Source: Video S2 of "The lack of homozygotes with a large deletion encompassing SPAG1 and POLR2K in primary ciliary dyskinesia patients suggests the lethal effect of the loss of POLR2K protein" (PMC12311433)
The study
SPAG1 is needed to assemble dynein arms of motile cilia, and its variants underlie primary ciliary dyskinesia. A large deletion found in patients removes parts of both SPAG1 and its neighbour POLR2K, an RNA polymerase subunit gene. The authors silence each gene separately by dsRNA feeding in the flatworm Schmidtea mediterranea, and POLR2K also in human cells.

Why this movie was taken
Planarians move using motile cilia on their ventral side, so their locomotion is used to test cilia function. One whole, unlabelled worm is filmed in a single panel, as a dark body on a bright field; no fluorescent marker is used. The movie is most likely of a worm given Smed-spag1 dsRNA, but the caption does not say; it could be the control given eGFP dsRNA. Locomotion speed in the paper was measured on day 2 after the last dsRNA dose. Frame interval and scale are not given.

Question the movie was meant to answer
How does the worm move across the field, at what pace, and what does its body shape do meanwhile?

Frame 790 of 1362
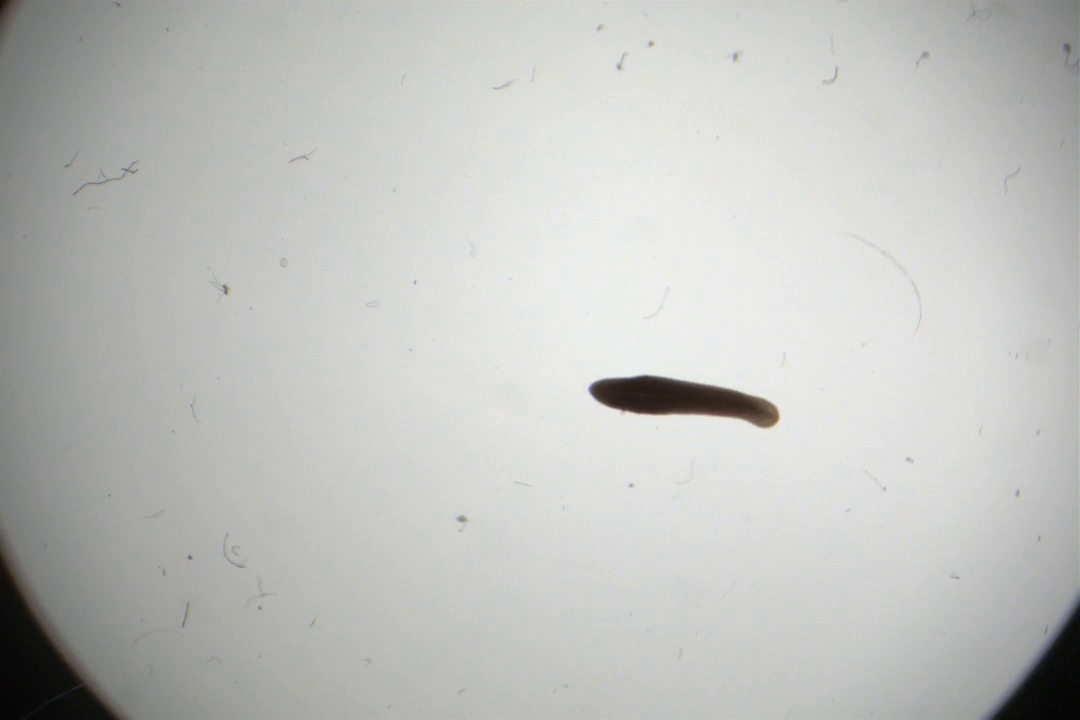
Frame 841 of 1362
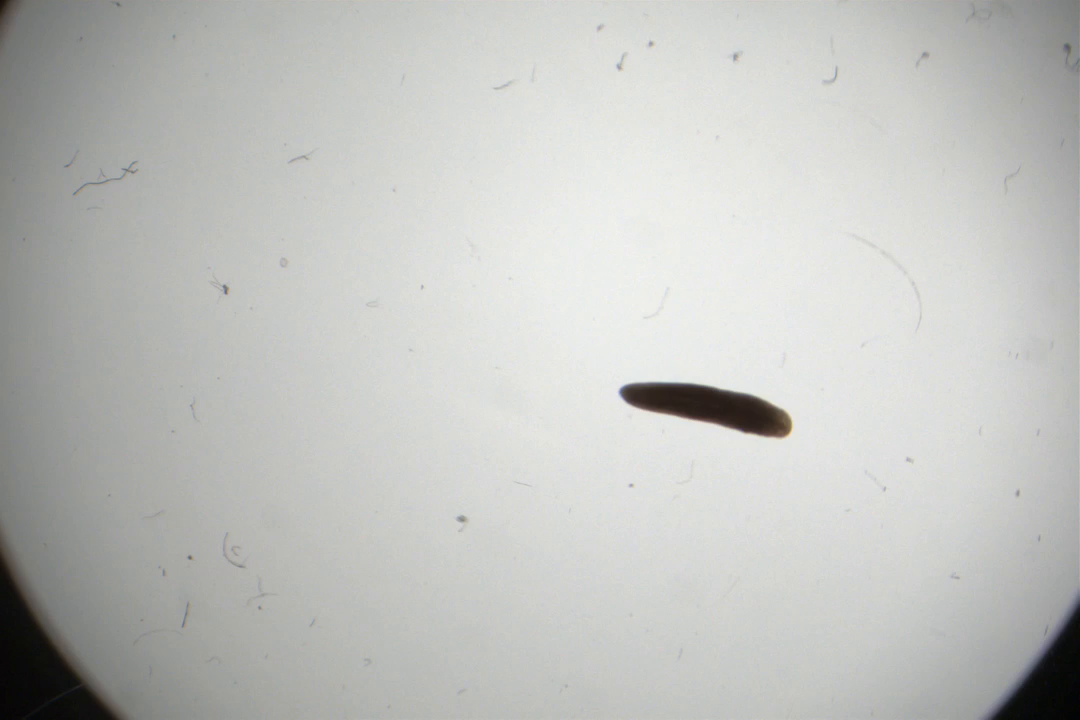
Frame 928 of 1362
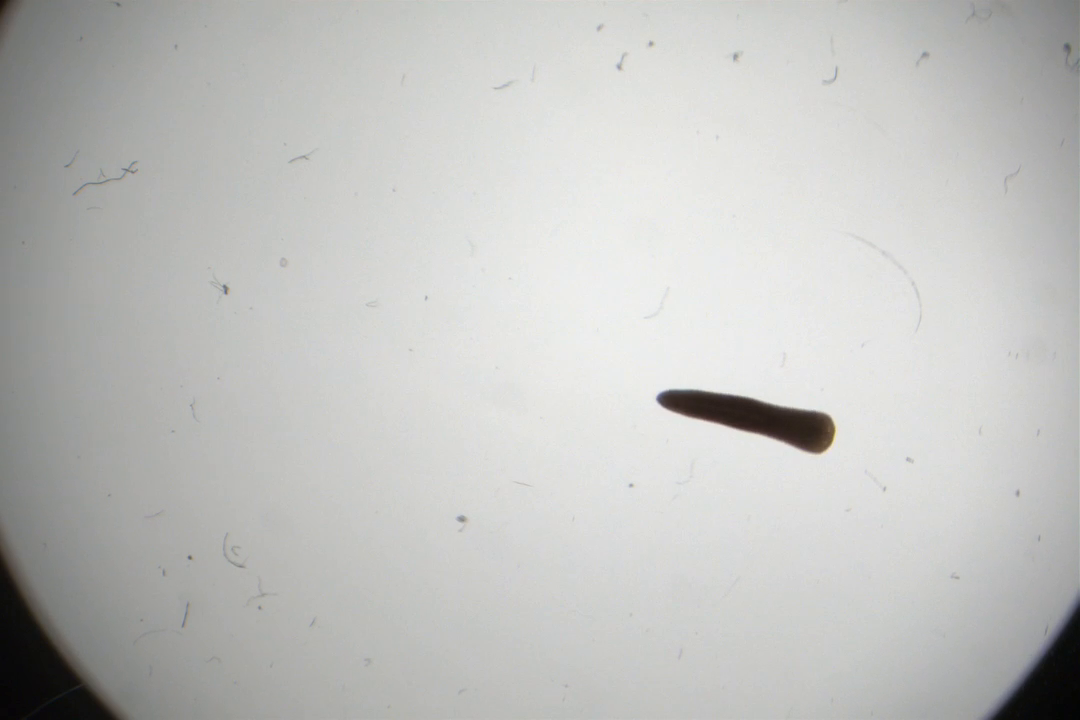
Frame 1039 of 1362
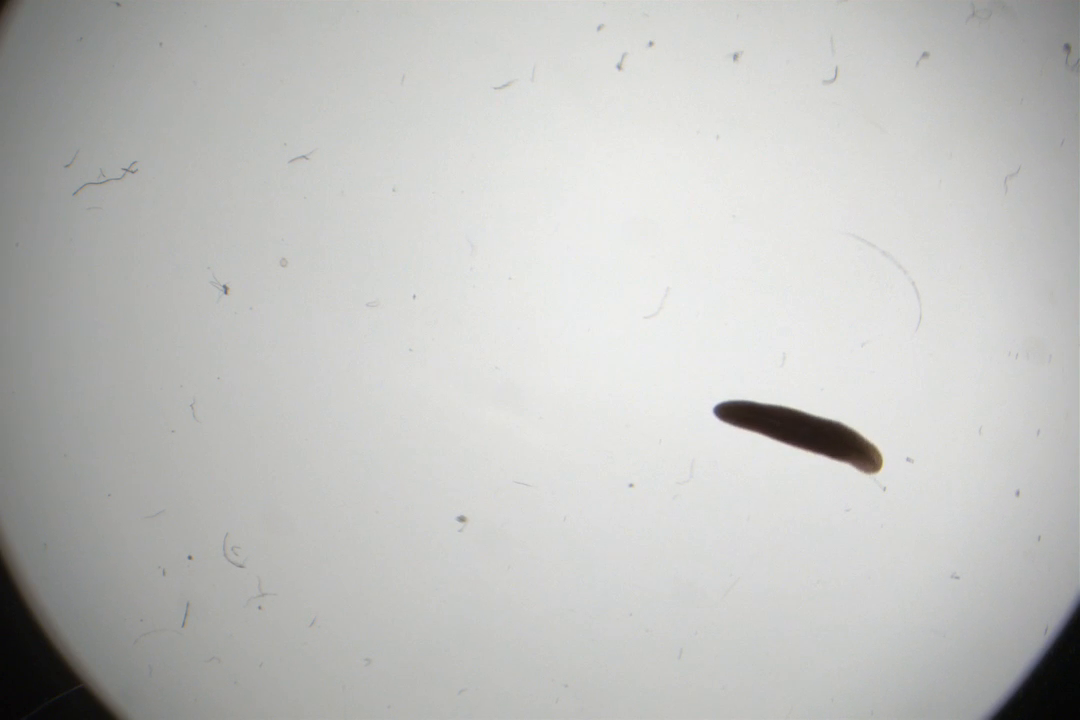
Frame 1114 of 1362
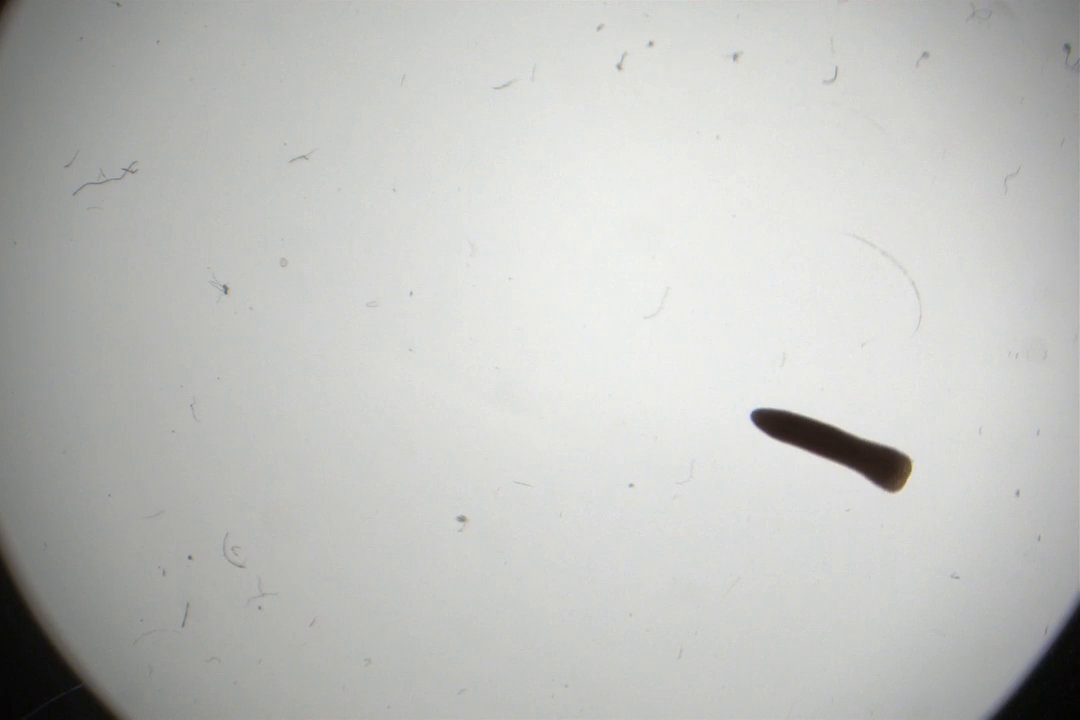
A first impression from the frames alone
The worm steps farther per cycle than its body lengthens. With two perfect alternating anchors, an inching animal advances per cycle by about its own change in length. In the straighter cycles this worm does better. From frame 737 to 841 both ends advance by roughly 0.3 body lengths, while the body lengthens by under a tenth. The notes' averages agree: about 0.23 body lengths per cycle against length swings of about 12%. The extra distance accrues while head and rear move forward together. Either the head-to-tail wave lets different regions step at different phases, so total length hides much of the stroke, or residual ciliary thrust carries the animal between strokes. The second would mean a partial loss of ciliary force rather than a full loss, and the excess could be a simple readout of it. Which process acts here is not visible.

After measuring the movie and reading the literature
Worm outsteps its own stretch through travelling wave
In one filmed flatworm that crawls by squeezing, each cycle carries it about twice as far as its whole body lengthens, mostly because different body regions stretch at different times, although a small leftover push from its cilia cannot be ruled out.

Only one crawling worm is available, and neither cilia nor ground forces were imaged, so the cause stays inferred.

The worm does step farther than it stretches. It advances 0.23 body lengths per cycle while its whole length swings by 0.125, and the ratio exceeds 1 in 13 of 14 cycles. In the cited cycle, frames 736-835, the figures are 0.29 and 0.09. Threshold and stage drift do not explain this.

The body shape suggests why. A wide zone forms at the head and runs to the tail (visible). Automatic picking confirms head-to-rear order in 9 of 12 distinct waves; the failures are bent cycles and the movie's end. From mid-body forward, wide means slow (r = -0.62 to -0.92), but hardly so near the tail (-0.18). Streaks inside the body stop and go. Because regions stretch at different times, total length hides much of the stroke. Stretch summed over two tracked segments is 0.93 of the step, and exceeds the total-length swing in 14 of 14 cycles; twelve optical-density segments give 1.11. In gliding worms that sum is 3-5 px rather than 46.

By the first reader's criterion this removes the need for ciliary thrust, but the criterion is weak: simulated waves match the sums with or without a slow glide, depending on pause length. The pauses say more. The head slows to 0.1 px/frame or less in 14 of 14 cycles and the mid-body in 13, against a mean of 0.457; the tail does so in only 6. Also against a perfect wave, some interior point is slow in only 0-67% of the frames, by cycle, in which both ends advance. A glide of up to about 0.1 px/frame therefore remains possible away from the head and could supply up to 45% of the excess; the head's bound implies less than a fifth. Drag, blurred pauses or weak cilia would look alike.

The two other movies show smooth gliding without the wave, as expected for an inferred control and a polr2k worm.

The paper reports inchworming and a three-fold slowdown; Figure 1C plots speed only. Peristalsis after ciliary loss is well known, and theory covers crawling by travelling waves. What remains is modest: a published measure takes planarian speed as elongation times frequency, which would underestimate this worm's travel about two-fold. Step minus elongation is not a sound readout of ciliary force. Ventral imaging of cilia, and worms with fully immotile cilia, would settle the remaining creep.

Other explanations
(a) Residual ciliary thrust as the main source of the excess: about 0.12. For: knockdown leaves 27% of transcript; rear body and interior keep creeping. Against: the head nearly stops in 14 of 14 cycles. Median head minimum is 0.006 (CI -0.02 to 0.04); simulated 0.1 px/frame glide gives 0.06-0.15.
(b) Small steady glide added to the wave: about 0.4 as a contribution. At 0.1 px/frame it would give 9 px per cycle, up to about 45% of the roughly 20 px excess; at the head's upper bound of 0.04, under 4 px (arithmetic). Drag by the front, or short pauses blurred by smoothing, would look the same. Strong anchoring could also hide thrust at the head.
(c) Measurement error, drift or head margin: about 0.02.
(d) Passive slip or inertia: about 0.03; inertia negligible at this scale by established knowledge, and interior streaks stop and go within a cycle.
(e) Scrunching, the escape gait: about 0.03; elongation is 0.116 here, against 0.39-0.49 for S. mediterranea scrunching and 0.23 ± 0.19 for peristalsis.
Rivals overlap, so probabilities need not sum to 1.

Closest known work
Nearest: PMC6894859 (opened, passages). S. mediterranea peristalsis when ciliary beating is disrupted: elongation 0.23 ± 0.19, 0.26 ± 0.07 cycles/s, 0.06 body lengths/s. Same gait class. It defines relative speed as elongation times frequency, taking total elongation as the step; here the step (0.23) is about twice the elongation (0.116). Left as new: the measured step-to-elongation ratio and local stretch, in one worm.
PMC7806059 (opened, passages): theory of travelling contraction waves giving retrograde, earthworm-like crawling under grip-modulated friction. Same mechanism, no planarians.
PMC3493443 (opened): ift172 and foxJ1-4 RNAi planarians move 'by peristaltic waves of whole body contractions (inchworming)'. No step analysis in the passages.
PMC12859697 (opened): armc3 RNAi inchworming, 1.30 to 0.47 mm/s; no stride in the passages.
PMC10002865 (opened): review; WDR92 loss gives peristalsis with reduced beating.
PMC13133735 (abstract only): slower swimming after ropn1l or tex9 RNAi.
Two likely key papers, tried by guessed ids, were not in the open collection, so the original scrunching and planarian dynein studies were not read.

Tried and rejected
Step minus swing as a direct readout of ciliary force: rejected; zero-glide simulations already give swing/step of 0.40-0.68.
Uniform-strain body coordinate: no relation to texture (r = -0.08). Optical density was best but only approximate (r = 0.68, residual 3.7 px).
Texture matching recovered imposed 5-10% stretches in central stations but failed at some outer stations; its negative speeds near the head (-0.3) suggest bias from the moving dark wave, so they were not used.
Raw minima of the bright streak rejected for path jumps; dark streaks were median-filtered.
Three-segment sum (1.08 of mean step) not relied on: the rear streak tracked poorly.
Head-to-mid lag of -42 frames read as +49, an alias of the 91-frame period; width-peak delays to the middle are mostly 24-45 frames.

